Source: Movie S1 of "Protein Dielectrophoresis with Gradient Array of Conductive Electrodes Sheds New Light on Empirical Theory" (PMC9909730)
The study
The authors build a chip with pairs of opposing gold sawtooth electrodes on glass, with a gap that changes in small steps from one pair to the next, so that each pair gives a different electric field gradient. They use it to test a model of how proteins respond to non-uniform electric fields (dielectrophoresis) with lysozyme, BSA and lactoferrin.

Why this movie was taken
It shows the device in use with purified chicken egg-white lysozyme labelled with FITC; no cells are present. Grey level is FITC fluorescence; the dark bands with facing teeth are presumably the metal electrodes. Protein in the study's experiments was at 500 ng/mL in 5 mM HEPES, pH 7.4, and the signal was a 0.3 MHz sine wave of 8 to 15 V peak to peak; the voltage used here is not stated, nor is which of two device designs. Printed labels read "Voltage ON" or "Voltage OFF". Single panel; no clock or scale bar visible.

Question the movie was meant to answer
Does the distribution of labelled protein around the electrodes depend on the applied voltage, and if so, where and how?

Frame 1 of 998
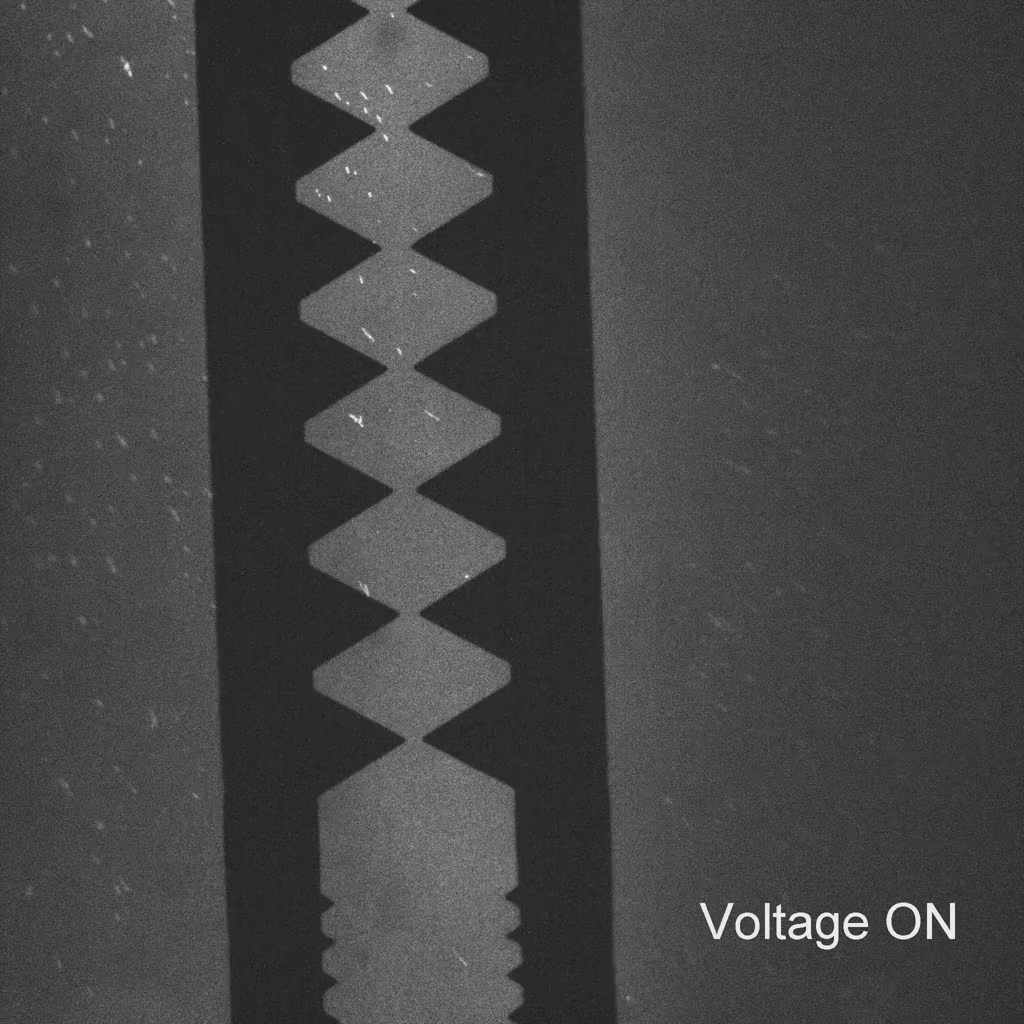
Lysozyme, a compact protein of about 14 kDa that is strongly positive at neutral pH, is dissolved here in low-salt buffer between opposing metal teeth. Diffusion constantly mixes such small molecules. The 0.3 MHz field reverses too fast for their net charge to carry them anywhere, but a non-uniform field can still pull on the dipole of the protein and its hydration water. That force would draw lysozyme toward the tooth tips, where field and gradient are strongest, if it polarises more than the buffer, and away from them if less. Classical theory predicts a pull too weak to beat thermal motion for so small a molecule, so visible redistribution would be informative. The tip gaps narrow stepwise along the array, sampling a series of gradients.

Although the label reads "Voltage ON", the FITC-lysozyme is still spread almost evenly through each space between teeth, with no clear enrichment or depletion at the tips. Either the field has only just been applied or its effect is too small to see yet. The scattered bright specks and short streaks are probably protein aggregates, since single molecules cannot be resolved. The dark electrodes probably block the fluorescence, so protein above the metal may go unseen.

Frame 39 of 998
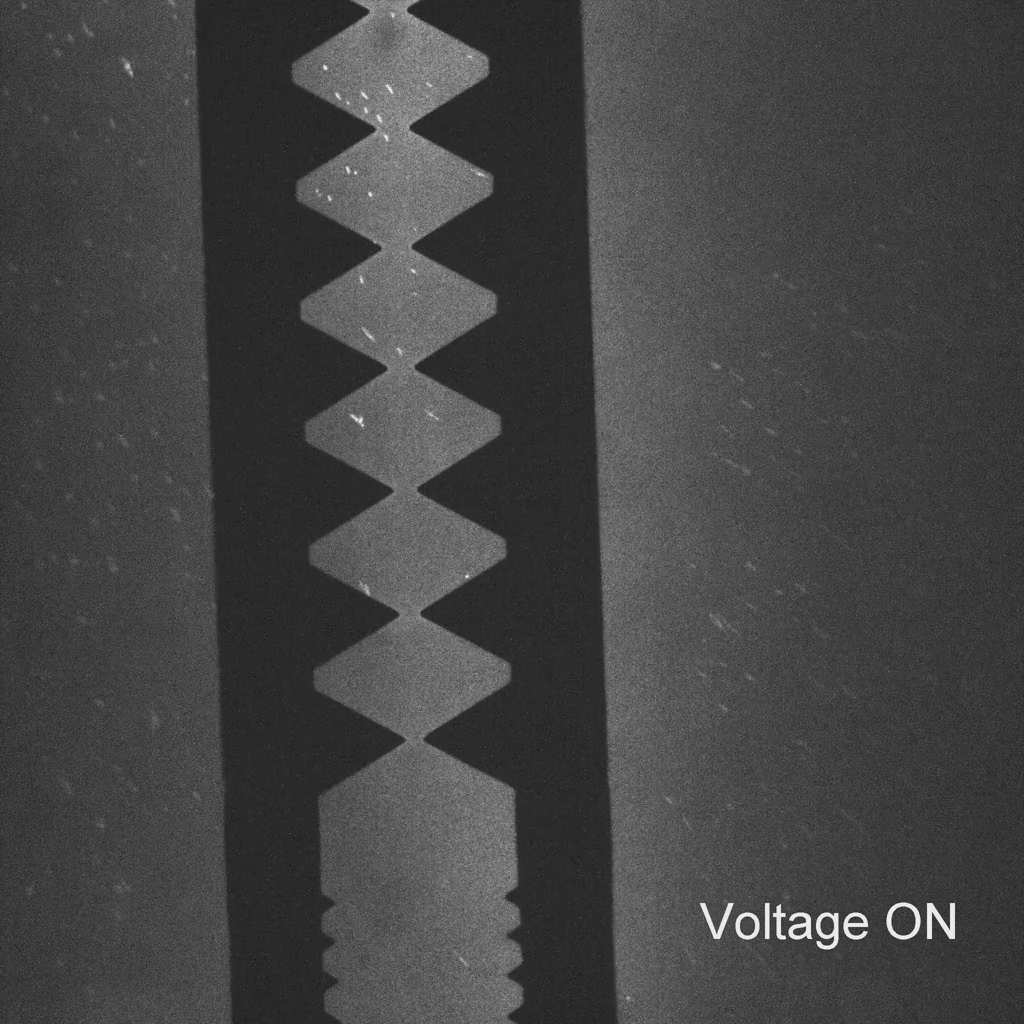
FITC-lysozyme is probably starting to gather where the field is strongest. Measured against the fluid just beside them, the two tightest gaps gain about 15% by the end of this interval and the wide upper gaps only 3-4%. The upper gaps look hazier mainly because the whole space around them has brightened. This order, tightest first, is what protein drawn up the field gradient (positive dielectrophoresis) against diffusion would produce. It is still weak, and fluid stirred by field heating or by ions at the electrodes could also deliver protein there.

The fluorescence also rises along the outer flank of one electrode and dims slightly beyond the other. The field there should be weak and similar on both sides, so dielectrophoresis is a poor explanation. Stuck specks fade on one side and sharpen on the other, which points to a shift in focus or illumination.

The specks between the teeth hold their positions throughout, so they are probably aggregates adsorbed to the glass and cannot report flow or force on the dissolved protein.

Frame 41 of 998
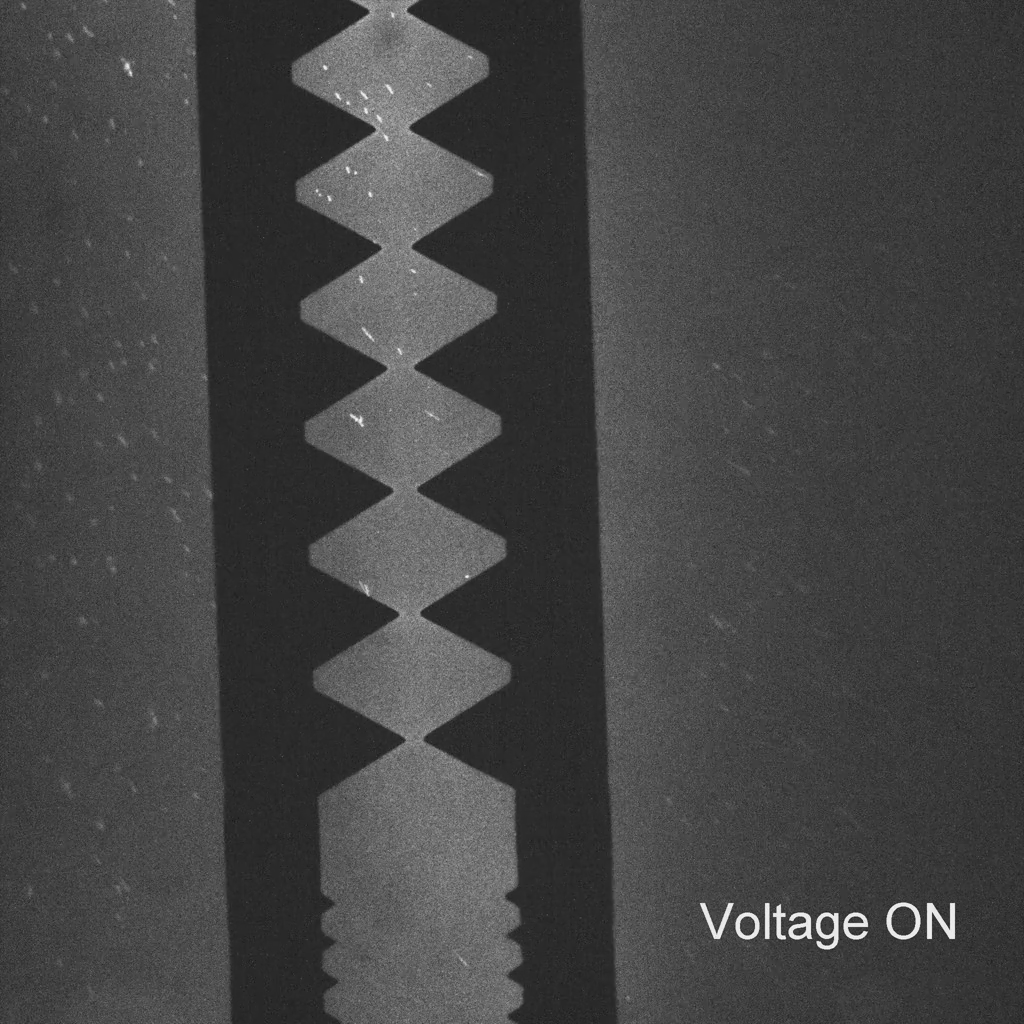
Lysozyme keeps its small excess at the tips through an abrupt optical change, with no measurable further gathering over these two frames. The tight gaps stay brighter than the fluid beside them both before and after, so the early enrichment is not just a product of focus or illumination.

The sudden change is graded across the chip. FITC signal rises by about 30% beyond one electrode and in the recesses on that side, changes less at the midline, and falls beyond the other electrode. The tooth-free stretch shows the same slope from one edge to the other. No field centred on the tooth tips would sort dissolved protein this way within two frames, and adsorbed aggregates sharpen on one side and blur on the other without moving. A shift in focal plane or illumination is therefore the likelier cause, and the outer flank that was bright has now dimmed, which supports the earlier reading of that glow as optical.

Because this shift raises and lowers whole regions together, gathering is best judged from each gap against its own surroundings.

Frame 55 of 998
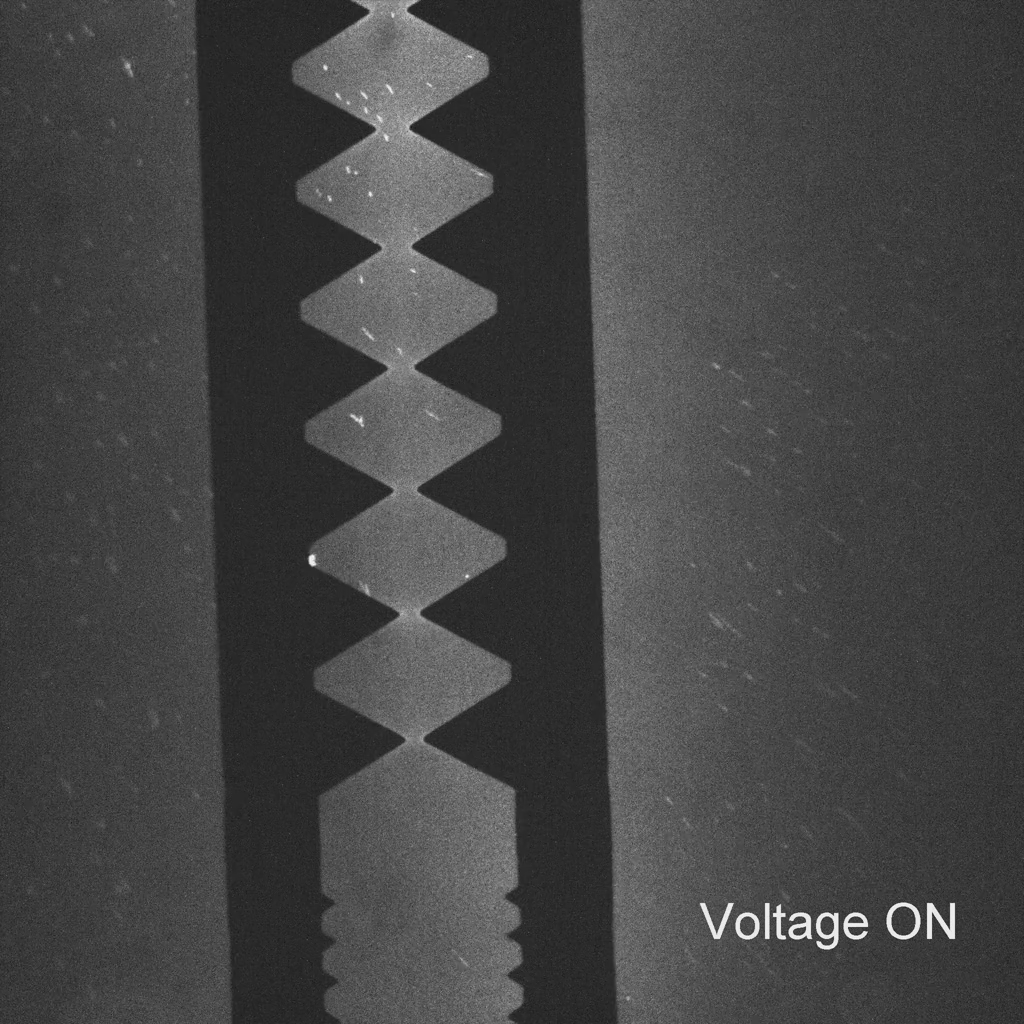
Lysozyme is now gathering at the tooth tips, as expected if the field gradient pulls it inward (positive dielectrophoresis). The two tightest gaps are about 50-60% brighter than the fluid beside them, while the widest gaps are only about 15% brighter. The gaps hold or raise their FITC signal even though the spaces between teeth and the tooth-free stretch end this interval dimmer. Weaker illumination or focus cannot raise the tips while lowering their surroundings. Diffusion should oppose any build-up, most successfully where the gradient is gentle, which fits the order of the gaps.

The optical shift continues: one outer flank brightens and its adsorbed aggregates sharpen while those on the other side fade. It affects how bright the whole region looks, and field-driven fluid flow could still contribute to the gathering.

A compact bright particle, probably an aggregate, has appeared at a recess between teeth, where the field should be weak. One arrival cannot show what force, if any, carried it.

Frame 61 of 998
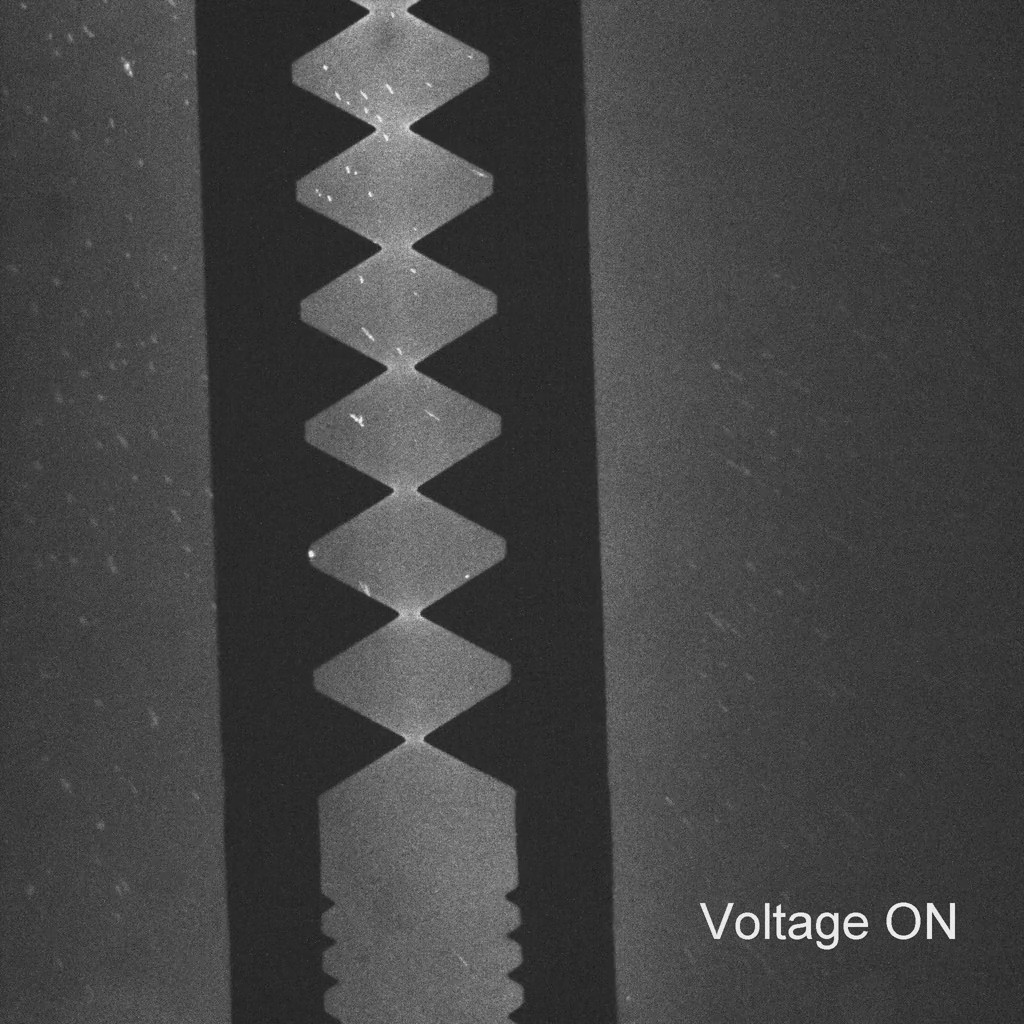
FITC-lysozyme is still building up between the facing tips, which strengthens the case for positive dielectrophoresis. The gaps stay brighter than the recesses beside them both before and after an abrupt optical change late in this interval. The tightest gaps also gain a little against the fluid next to them. Focus or illumination therefore alters how bright the enrichment looks but probably does not create it.

Most of the extra brightness at the tips now should not be read as a burst of protein arriving. The signal rises at the same moment across most of the inter-electrode space, including the broad tooth-free stretch, while one outer flank dims and its adsorbed aggregates fade as those on the other side sharpen. This is the same switch seen earlier, now reversed. The underlying gain is slower and uneven, largest where the gap is narrowest, as expected if inward pull still exceeds outward diffusion, though field-driven flow could help.

The bright particle at the recess drops out of view for one frame, then reappears slightly displaced along the metal edge. It is probably loosely held and jiggling in and out of focus, with no sign of being drawn to a tip.

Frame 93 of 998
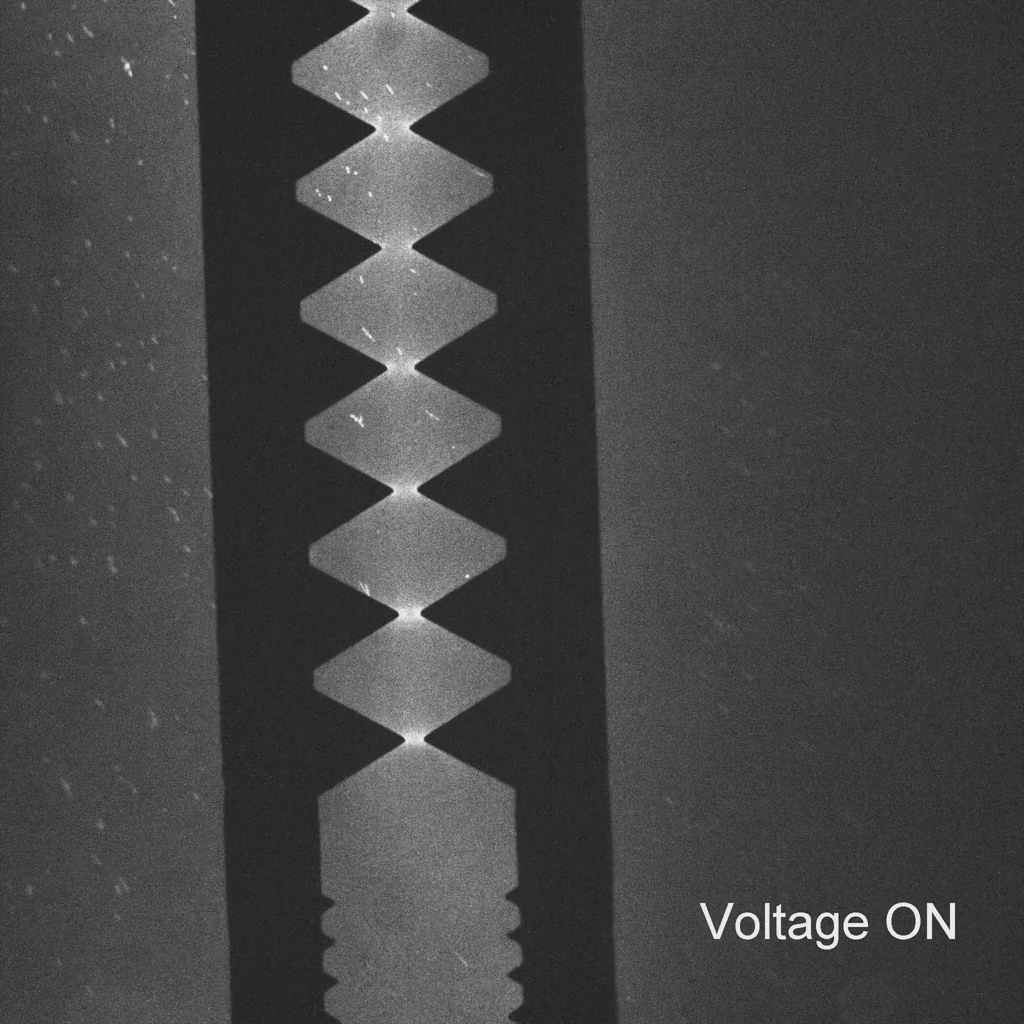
Lysozyme is now clearly accumulating where the field is strongest. FITC signal between the facing tips climbs progressively while the recesses and the broad tooth-free stretch stay almost level, and the rise persists as the outer flank alternately brightens and dims, so the optical switching cannot explain it. Inward transport still exceeds diffusive loss.

The tight lower gaps, which led from the start, now hold compact, intense foci about twice as bright as the fluid beside them, while the wider upper gaps show a more diffuse glow, about 35% above theirs. At equal voltage a narrower gap gives a stronger field and gradient, so this ordering fits positive dielectrophoresis, the response consistently reported for proteins between metal electrodes (PMC8876334). Heating-driven flow would also be strongest there. The neighbouring recesses show no obvious depletion, so protein is probably resupplied from the surrounding solution. Whether it is held in solution or sticking at the tips needs the voltage-off test.

The particle at the recess stays in place for nearly the whole interval and is missing only in the last frame. It blinked out and returned once before, so it may only have left focus. It shows no travel to a tip.

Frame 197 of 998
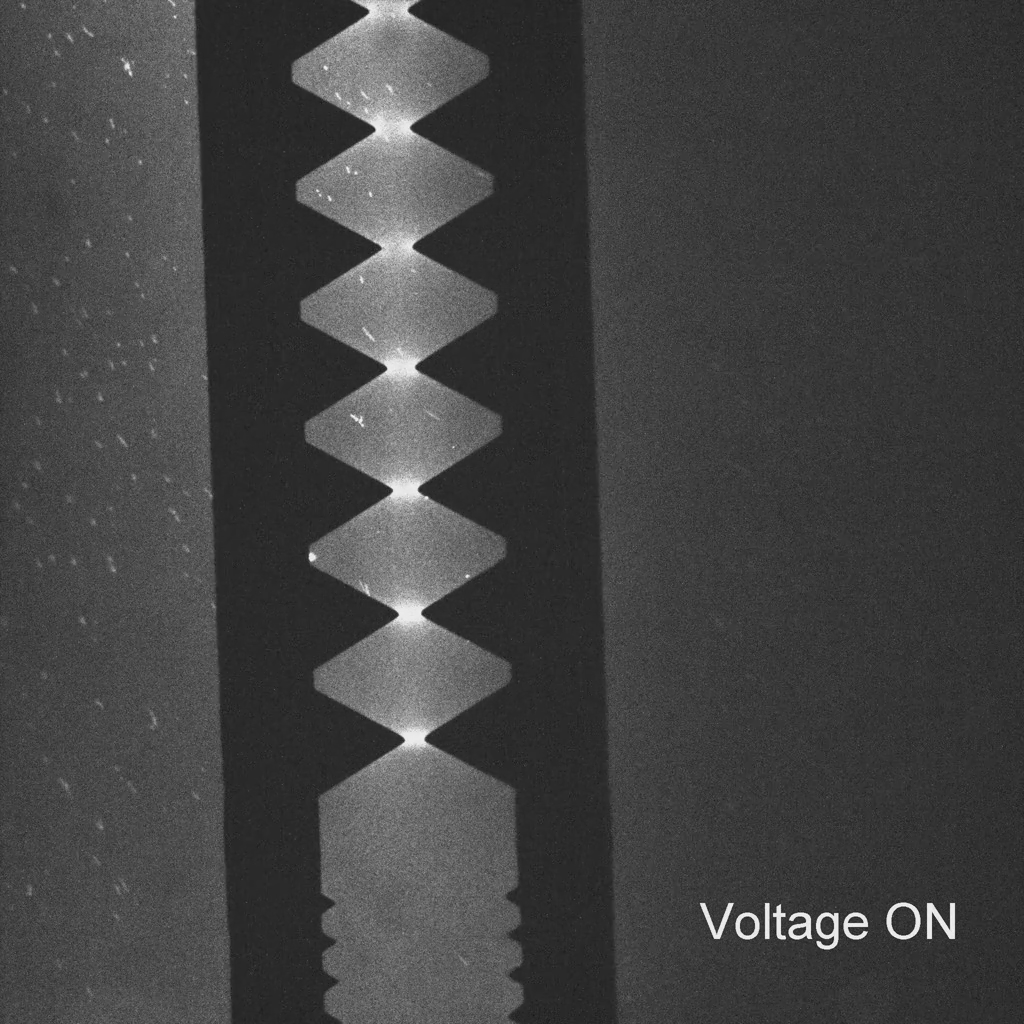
Lysozyme keeps accumulating at the facing tips, and the enrichment now reaches every gap. The wider upper gaps, previously only hazy, have become bright, so gentler gradients also hold protein when given more time. FITC signal also spreads from the gaps into the neighbouring spaces, strongest along the midline between successive tips, while the recesses and the broad tooth-free stretch change little. That shape fits an inward pull balanced by diffusion, with protein mostly in a concentrated cloud rather than only a coating on the metal, though adsorption is not excluded.

Most of the gain comes in the first half of the interval, then growth slows. The tightest gaps are saturated by about frame 143, which hides any further build-up there. The unsaturated midline haze also slows, so inward transport may be nearing diffusive loss.

The bright particle at the recess is back at once and stays, so it had only left focus. A weak-field corner could hold an aggregate by negative dielectrophoresis, but simple adhesion is equally possible. A smaller particle appears at about frame 103 beside a tooth tip at one of the tight middle gaps and also stays, so particles are settling in both strong-field and weak-field places.

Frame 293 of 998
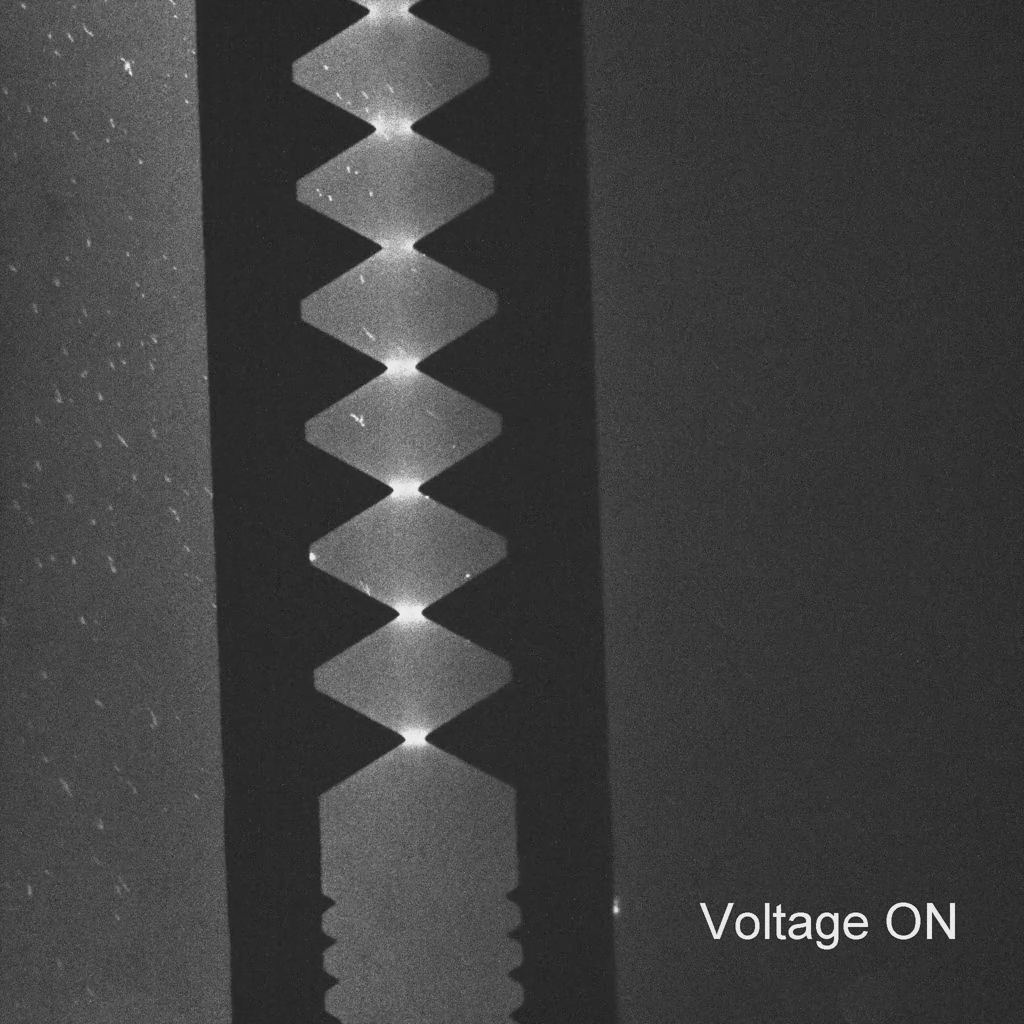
Lysozyme may be nearing a balance between inward pull and diffusive escape, but a level signal here does not prove it. The tight tip foci are saturated and cannot show change. The wide gaps dim by about 8% and the midline haze by about 15%, while the broad tooth-free stretch loses nearly 20%. Fluorescence is therefore falling everywhere, probably through bleaching of FITC together with the drifting optical state. The gaps lose least, so they are still gaining relative to the surrounding solution. Slow continued gathering offset by a general fade fits better than a strict plateau, although filling of binding sites on the metal or glass would also look like this. The wide gaps stay more diffuse than the tight ones, as expected if each gradient sets its own balance.

A new bright particle, probably an aggregate, appears early at the outer edge of one electrode, far from the tips, and stays there. Simple adhesion is the likeliest explanation, and makes it more plausible for the recess particle, which also remains.

